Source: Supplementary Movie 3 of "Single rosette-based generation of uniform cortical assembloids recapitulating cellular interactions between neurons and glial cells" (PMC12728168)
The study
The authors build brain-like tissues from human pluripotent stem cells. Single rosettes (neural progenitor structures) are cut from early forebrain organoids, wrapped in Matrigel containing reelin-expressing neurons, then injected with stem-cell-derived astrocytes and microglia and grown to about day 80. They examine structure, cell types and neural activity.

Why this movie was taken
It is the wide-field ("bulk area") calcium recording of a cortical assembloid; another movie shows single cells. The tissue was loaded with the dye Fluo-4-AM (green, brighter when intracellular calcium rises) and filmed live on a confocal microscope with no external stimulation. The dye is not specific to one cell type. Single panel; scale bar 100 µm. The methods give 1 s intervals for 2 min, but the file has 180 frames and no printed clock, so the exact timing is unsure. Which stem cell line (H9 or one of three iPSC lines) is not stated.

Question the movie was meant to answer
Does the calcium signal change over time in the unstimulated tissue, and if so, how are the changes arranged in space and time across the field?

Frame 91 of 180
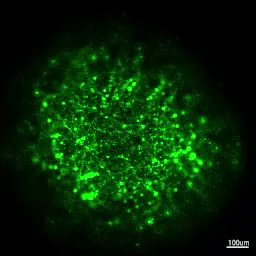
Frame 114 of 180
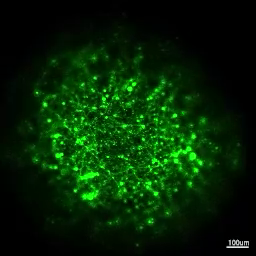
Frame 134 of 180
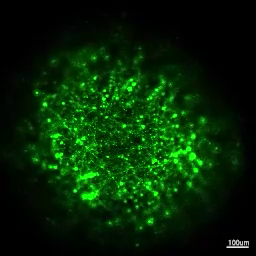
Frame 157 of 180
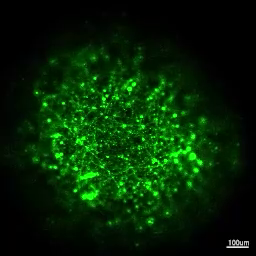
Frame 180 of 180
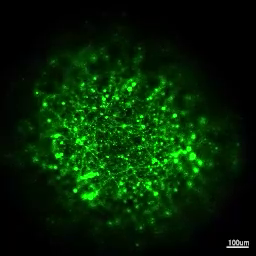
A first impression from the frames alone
One large rim cell or cluster abruptly loses its dye signal with no preceding rise. Seen: the object is stable through frames 1-170. The notes measured a drop of about 40% in one frame, then a fall below half within ten frames; it is distinct at frame 169 and reduced to a remnant at frames 174 and 180. Neighbours do not drop, and adjacent tissue reportedly brightens by about 6% for roughly five frames. Established: calcium clearance usually takes seconds, and bleaching or whole-tissue focus drift would also affect neighbours. Inference: membrane rupture with dye spill is the leading idea. Alternatives are detachment of a loose cell, or uptake or displacement by a motile microglial cell. It may be a cell death caught live, and possibly a damage signal to neighbours.

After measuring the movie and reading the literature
One rim cell abruptly loses its calcium dye
In a live recording of lab-grown human brain tissue, one of 103 bright objects, a cell or small cluster at the rim, lost about 60% of its dye signal between two consecutive frames and did not recover before the movie ended; a burst membrane is the likeliest cause but was not tested.

The decisive tests for cell rupture (a death dye, a z-stack, a calcium-insensitive label, the raw file) are unavailable, and the one indirect test possible here, a dye halo, is not convincing. What is secure is the loss itself.

A bright lobed cell or small cluster, roughly 31 µm across, sits at the lower rim of the assembloid. For 170 frames it shares the slow drifts of its rim neighbours. Between frames 170 and 171 it loses 39% of its raw signal, or 60% above local background, and declines further to the end. Of 103 bright objects measured, it is the only one with a step loss above 15%. The tissue does not shift, traced neighbours do not step, and the drop is not at an encoder refresh.

Rupture of one cell, with dye lost into the medium, is the best guess at about even odds. The slow further decline and the remnant in place fit it. A loose cell leaving the focal plane is the main rival. A faint 8% brightening appears at the upper right, but rises as large occur at 8 of 127 other times, and the signal regained in plane is a minority of that lost. No swelling is seen.

Companion Movie 4, a different field with the same dye, gives indirect support. Of three abrupt diffuse brightenings, two linger and spread: the near signal falls while that about 80-110 µm away keeps rising. The third fades almost completely and may be a calcium transient. One source cell gradually rounded first and flattened afterwards; it is the only one of 14 measured cells to do so, and the other identified source did not. Both sources stay display-saturated, so loss of dye from them cannot be measured. These events are gains of signal, not repeats of the loss.

A damage signal to neighbours is not supported: distant brightening is near in time but over 300 µm away and partly starts earlier.

In the source paper's text passages, Fig. 3, Supplementary Fig. 5 and the readable supplements, no death or dye loss during imaging is mentioned; both movies are presented as neuronal calcium surges. The Reporting Summary had no readable text. Abrupt fluorophore loss on membrane failure is known from induced pyroptosis in macrophages. What remains is one unreported, probable example in an assembloid, and a modest caution that some local brightenings in Movie 4 might be released dye. Whether any entered the published counts is unknown.

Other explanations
1. Loose rim cell leaving the optical plane: about 30%. For: free edge, one-frame loss, no clear plume. Against: continued slow decline and remnant; no local tissue shift. Needs a z-stack.
2. Rapid calcium fall in an intact cell: about 10%. For: the dye reports calcium; a remnant stays. Against: no other object falls like this (1 of 103); no preceding spike; no return in ten frames.
3. Encoding, splice or focus artefact: about 5%. Against: not at a refresh frame, no shift, neighbours steady. Raw stack unavailable.
4. Microglial uptake or displacement: about 5%. Against: no object seen to gain the signal or move in. Microglia unlabelled here.
Damage signal to tissue: not supported. An arc and a cell at (75,190), both over 300 µm away, brighten from about frames 171-174, but parts begin at 165-166, it is one coincidence, and known damage waves are slower (inference).

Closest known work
Nearest: PMC5682879 (opened), single macrophages in pyroptosis lose cytosolic GFP or tdTomato precipitously after membrane permeabilisation, with swelling. Same: abrupt loss of a cytosolic fluorophore. Differs: toxin-induced, macrophages, death dye used. Left as new: only one unreported, unproven example in a human cortical assembloid.
PMC9364045 (opened): laser lysis of one astrocyte disturbs calcium in surrounding cells. Differs: induced; here no neighbour response is established.
PMC12034461 (opened): loss of fluorescent-protein emission as a neuronal death marker in mouse slices and in vivo. Differs: scored between sessions, injury model.
PMC11567556 (opened by keyword): phototoxicity in live intestinal organoids; no matching event in the passages returned.
PMC10987646 (not opened; opening seen): membrane rupture in ferroptosis.
My title and abstract searches surfaced no paper on spontaneous lytic dye loss in a brain organoid calcium recording; this is not proof of absence.

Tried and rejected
Refresh, tissue shift, saturation and bleaching as causes of the drop. A second loss of the same kind in the movie: none among 102 other objects. A dye halo as proof of rupture: failed, since comparable steps occur at 8 of 127 other times once the best of eight wedges is taken into account; my earlier single-wedge comparison overstated it. Rounding before release as a general sign in Movie 4: seen in 1 of 14 measured cells, and in only one of the two identified cloud sources. All three Movie 4 events as dye release: the frame-12 event fades to 7% near the source and is dropped. A link to the distant arc: dropped. Opposite-phase changes of centre and rim may be slow focus or shape change; not pursued.

